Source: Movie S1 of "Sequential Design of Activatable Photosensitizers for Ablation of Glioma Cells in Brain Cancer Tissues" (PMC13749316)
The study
The authors make light-activated, cell-killing compounds (photosensitizers) for brain cancer. One, Gal-SeNBD-oleamide, carries a galactose cage designed to be removed by the enzyme β-galactosidase, and an oleic acid chain intended to help cell uptake. They test it in patient-derived glioma cells, immune cells and brain tissue slices.

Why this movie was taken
To follow the caged compound in live cells without washing it away. The cells are most likely E17, a human patient-derived glioblastoma stem cell line; the file itself does not name them. Single panel, time-lapse fluorescence confocal microscopy. Red is emission from the compound (excitation 520 nm, emission about 600 nm); the caged form is designed to be dim and the released form, SeNBD-oleamide, fluorescent. There is no separate cell or nuclear marker. The related figure gives 10 µM compound for 60 min at 37 °C; the frame interval is not stated and no clock is printed. Scale bar 200 µm.

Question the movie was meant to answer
Does the red signal in the cells change during incubation with the caged compound, and if so, where and how?

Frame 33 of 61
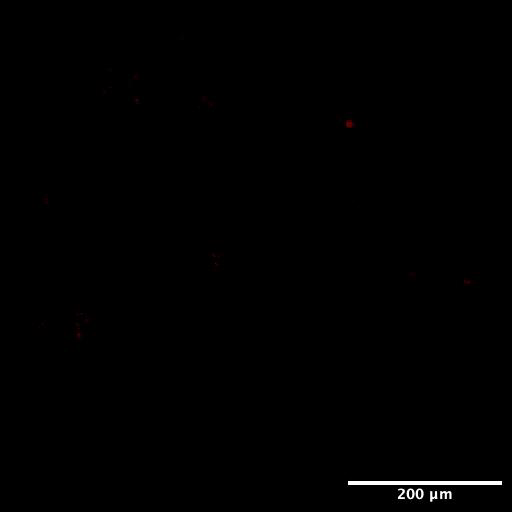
The glioma cells here are near the start of showing converted compound: the field holds nothing above the display floor for roughly the first 24 frames apart from brief traces, one compact body lights up at frame 25, and the other groups join mostly between frames 29 and 33. Gal-SeNBD-oleamide stays in the medium, and its oleic chain should help it enter cell membranes. β-Galactosidase, in most human cells mainly a lysosomal enzyme, would then cut off the galactose and release SeNBD-oleamide, which fluoresces. The movie therefore probes uptake and uncaging together, and cannot separate them alone. NBD-type dyes also tend to brighten in lipid surroundings, so location could affect intensity too. The dark lead-in may be a true delay, a late dye addition, or product building up below the floor.

The medium gives no visible signal, as expected if extracellular compound remains caged and dim, although the display cuts weak signal to black. The faint spots sit in loose groups some 20-45 µm wide, so a spot is more likely a cell or the product-rich part of one than a single lysosome. The compact body, about 10 µm across, is clearly brighter; it could be a rounded or dying cell that took up more compound, or an aggregate of this greasy molecule. With no cell marker, unlit cells are invisible, so darkness does not mean empty space.

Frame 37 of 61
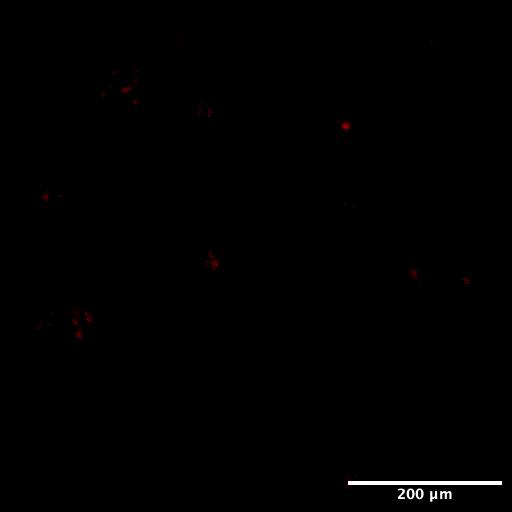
The glioma cells are accumulating fluorescent product, most likely because caged compound keeps entering and β-galactosidase keeps releasing SeNBD-oleamide faster than it is lost or bleached. Total signal nearly triples between frames 33 and 37, and nearly all the faint sites take part while the medium stays dark, so the signal builds up inside or on cells. A rise from an earlier dark field makes steady autofluorescence an unlikely main source, although a slow focus drift could also lift many sites together. In U-87MG glioblastoma cells another galactose-caged photosensitizer likewise grew brighter with longer incubation, and its signal was lysosomal (PMC9490748).

The product stays in spots of roughly 10 µm rather than filling each group evenly. That is too coarse to resolve lysosomes or lipid droplets, so the compartment is open. Cells differ in pace: the uppermost cluster gains a distinct bright spot only by frame 36, and its neighbour brightens to frame 35 and then levels off while its spots shift, through cell movement or a change of focal depth. The compact bright body gains less in proportion, about 1.5-fold, and a faint spot now flanks it, so it more likely belongs to a cell than to a free aggregate.

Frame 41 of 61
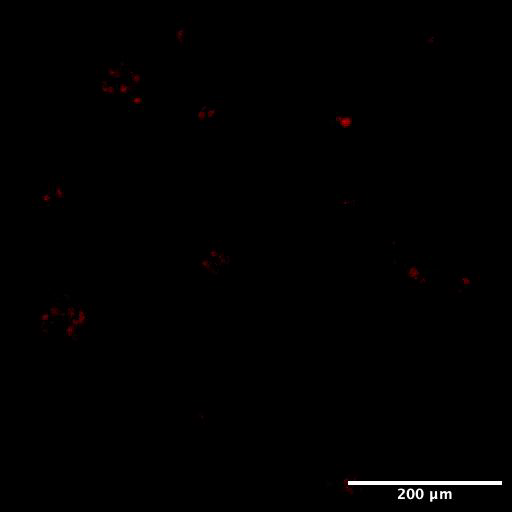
The glioma cells continue to build up fluorescent product, total signal doubling again, and more of them now cross the detection threshold. This fits continued uptake and uncaging at cell-specific rates, set perhaps by β-galactosidase level or membrane loading. A cell near the top edge emerges at frame 38 and strengthens, the left-hand cell gains a partner of nearly similar brightness, a group at the bottom edge strengthens about fourfold, and the medium stays dark. A faint site in the lower field appears and weakens again, so cells entering or leaving focus still contribute.

The larger clusters now span about 50-60 µm, with spots about 6-10 µm wide and typically 13-17 µm apart. Each spot is therefore probably a cell or its perinuclear region, and the clusters are small cell groups, as glioma stem cells often form.

The pattern within groups also changes: the central one opens into a loose ring with little net brightening. Between the two lower-left groups new spots light up in the gap and seem to join them, with little approach of the spots already present, so loading of a previously dim cell explains it better than migration.

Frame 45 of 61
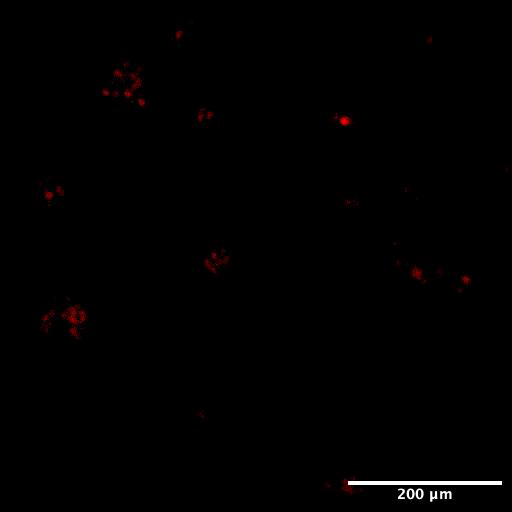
The glioma cells keep gaining fluorescent product, with no plateau yet: total signal rises about 1.7-fold from frame 41, so uptake and uncaging probably still outpace loss and bleaching. The central group, which lagged before, doubles and fills in, and the bottom-edge group gains even more. One of the left-hand pair pulls ahead of its partner, and weak sites appear around the right-hand groups while the medium stays dark. The faint site in the lower field now persists from frame 43, so its cell is probably accumulating product too. The brightest body keeps climbing until its core reaches the display limit at frame 45; any later levelling of that core cannot be read as the cell filling up.

The clearest change in pattern is at lower left, where separate patches thicken through an arc into a nearly closed ring, about 25-30 µm across, around a small dark centre. This could be one cell with product in its cytoplasm and a product-poor nucleus, or several cells around a gap; without a nuclear marker I can't tell. If it is one cell, some spots I called cells may be parts of cells. Its left neighbour stands apart again.

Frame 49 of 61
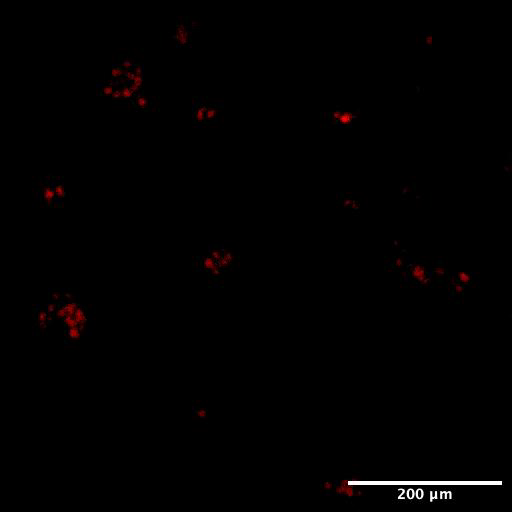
The glioma cells are still accumulating fluorescent product without a visible plateau, and the dimmer cells are now catching up, as expected if uptake and uncaging started at similar times but run at different rates, or if they started at different times. The bottom-edge group gains most, nearly threefold, and the lone lower cell about 2.5-fold as it condenses into a clear spot. At the left edge, the weaker partner closes part of the gap on its neighbour. The spot beside the brightest body becomes distinct, and weak sites in the right-hand groups strengthen. The brightest body itself changes little because its core is already at the display limit, so its true gain is hidden.

The lower-left ring does not last: its dark centre fills by frame 47, and the group then resolves into several lobes. Above it a faint spot that was already present gains a companion. The loss of the ring leaves both readings open, several cells shifting or product passing over a nucleus. The upper-left group meanwhile forms a clearer ring around a dark centre, so these clusters keep rearranging while they load, although focus could contribute and gaps this small are near the detail the movie preserves.

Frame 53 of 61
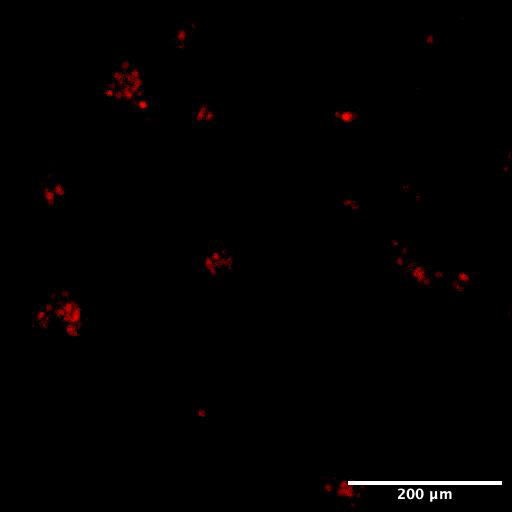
The glioma cells are still gaining fluorescent product quickly: total signal rises by nearly half between frames 49 and 53, the largest step so far in absolute terms, and every main group takes part. Uptake and uncaging therefore probably still outrun loss. The upper-left group gains most among the large ones, about 75% together with the cell beside it, which sharpens into one of the brighter spots by frame 52. The bottom-edge group nearly doubles, the lower-left and right-hand groups rise by 40-50%, the central group by about a third while it reshapes, and sites at the right edge become clear. The lone lower cell gains about a quarter. The brightest body appears to change least, but its core is at the display limit. The medium remains dark, so released product is not visibly building up outside the cells.

The upper-left group's dark centre fills from frame 51. Slow penetration into a clump's interior could do this, but that centre had opened only recently, so cells or product-rich compartments shifting through the focal plane are also likely. A gap that closes does not decide between a space among cells and a nucleus.

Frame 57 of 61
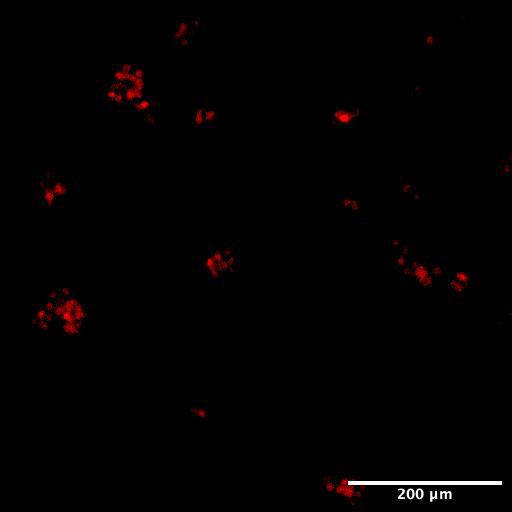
The glioma cells go on adding fluorescent product at nearly the pace of the previous interval, total signal rising by more than a quarter, while the product they already hold also shifts in pattern. Uptake and uncaging probably continue in bright and weak groups alike: the upper-left, lower-left, right-hand and bottom-edge groups each gain roughly 25-40%. Weak sites gain too. The very faint spot beyond the cell beside the upper-left group becomes distinct, the lone lower cell gains a dim flank, and the weak pair above the right-hand chain strengthens by half. The medium stays dark. From the brightest body a faint curved extension some 15-20 µm long becomes clearer on one side, probably a cell process or a neighbouring cell, which fits a cell better than a free aggregate.

The upper-left group reopens around a dim centre from frame 55, with roughly 10 µm lobes around it, and its right-hand neighbour's two lobes separate with little net gain. Lower left, the dense patch divides into separate lobes. Cells moving within a clump could do this, as could product-loaded compartments shifting inside larger cells, or focus drift. The persistent lobes show product staying concentrated rather than spreading evenly, but don't identify the compartment.

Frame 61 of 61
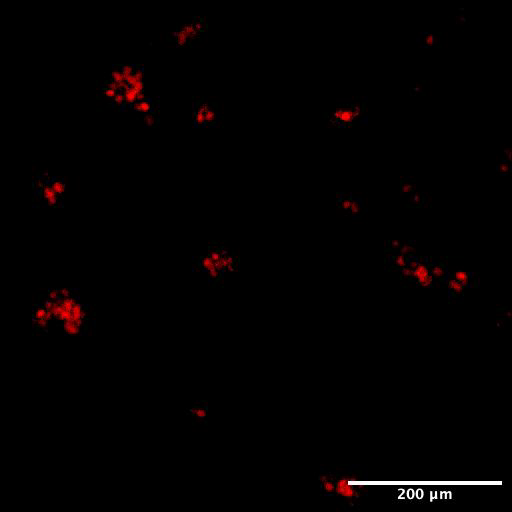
The glioma cells end the movie still gaining released product, in bright groups as well as weak ones, so uptake and uncaging probably still exceed loss. Total signal rises by another quarter from frame 57, in absolute terms as large a step as any before it. The upper-left and lower-left groups gain 25-30%, the right-hand chain about as much, and the top-edge group, up by half, joins into a band. Sites at the right edge strengthen and a few new faint ones appear there. More of the cell area nears the display limit, which would hide some of the gain. The medium stays dark.

The two lobes of the upper-left group's right-hand neighbour become joined by a clear arch from frame 59, where a fainter one had come and gone, around a small dark centre. At about 25 µm across, this could be one cell with product-filled compartments beside its nucleus, or a few small cells.

SeNBD-oleamide is a photosensitizer, and light damage that ruptured lysosomes could spread product through cells. The spots stay patchy, but spread within one cell would be hard to see at this magnification, and cell health can't be judged here.

Across the movie, cell-associated signal rose unevenly and stayed patchy. That fits intracellular uncaging, but proving β-galactosidase dependence would need an inhibitor or enzyme-deficient control.

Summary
Gal-SeNBD-oleamide is designed to enter cells with help from its oleic chain, lose its galactose to β-galactosidase and become fluorescent SeNBD-oleamide. The probable glioma cells behaved as this scheme predicts, although the enzyme step is inferred. No clock is given; if the 61 frames span the stated 60 min, frames would be about 1 min apart, but this is a guess.

The field stayed at the display floor, apart from brief traces, until one compact body appeared at frame 25; other groups joined mostly between 29 and 33. Total signal was about 3% of its final value at frame 33, 17% at 41, 43% at 49 and 80% at 57. The gain per frame grew until about frame 50 and then held at a similar level to the end, so no plateau is evident. Weaker cells kept becoming detectable, including a lone lower cell and sites at the right edge, while bright groups also kept gaining. Product stayed in lobes and spots that changed pattern within largely stationary groups, and the medium stayed dark.

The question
Yes, the compound's signal changes: it rises in or on the cells during incubation, from a dark field to many bright groups. It appears at discrete sites, grows brighter and reaches more cells, at different rates, and is still rising at frame 61.

The movie answers the question partly. The rise and its patchy distribution are clear; the true onset, real rate and organelle are not. Weak signal is cut to black, which delays apparent onset, can make a steady rise look accelerating and makes the medium look wholly dark. Uptake, galactose removal and brightening in lipid could each contribute, and focus shifts affect individual sites. Without an inhibitor, an enzyme-deficient line or an uncaged comparison, β-galactosidase dependence is not shown. Other galactose-caged photosensitizers gave lysosomal signal in U-87MG glioblastoma cells (PMC9490748) and in senescent cells (PMC11336962), so a lysosomal site is plausible here but untested.

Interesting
1. Cells became detectable at different times: the brightest body led at frame 25, most groups followed by 33, and the lone lower cell persisted only from about 43. Enzyme activity, uptake or depth could differ between cells. I am confident of the staggered timing, not its cause. Track single cells in z-stacks with a membrane dye, then measure their β-galactosidase.

2. Signal was still climbing at the end: more than half of the final total was gained after frame 49. Continued supply from the unwashed medium could explain this; in senescent HeLa cells loaded with another galactose-caged photosensitizer, moving them to fresh medium gave no further rise (PMC11336962). I am confident of the rise, not the cause. Wash out the compound midway and image longer.

3. Product stayed in lobes about 10 µm across, sometimes around dim centres (upper-left group, frame 49). These may be perinuclear organelle clusters in large cells or separate small cells. The patchiness is clear; its scale of organisation is uncertain because the movie is coarse and compressed. Nuclear, lysosomal and lipid-droplet markers at higher magnification would decide.

4. The brightest body was first to appear and climbed until its core reached the display limit at about frame 45, so its later levelling is not informative. Flanking signal and a faint curved extension then appeared. It could be a stressed cell that loaded quickly, or an aggregate on a cell. My confidence is low. Test with a viability dye, transmitted light and unsaturated intensity measurements.

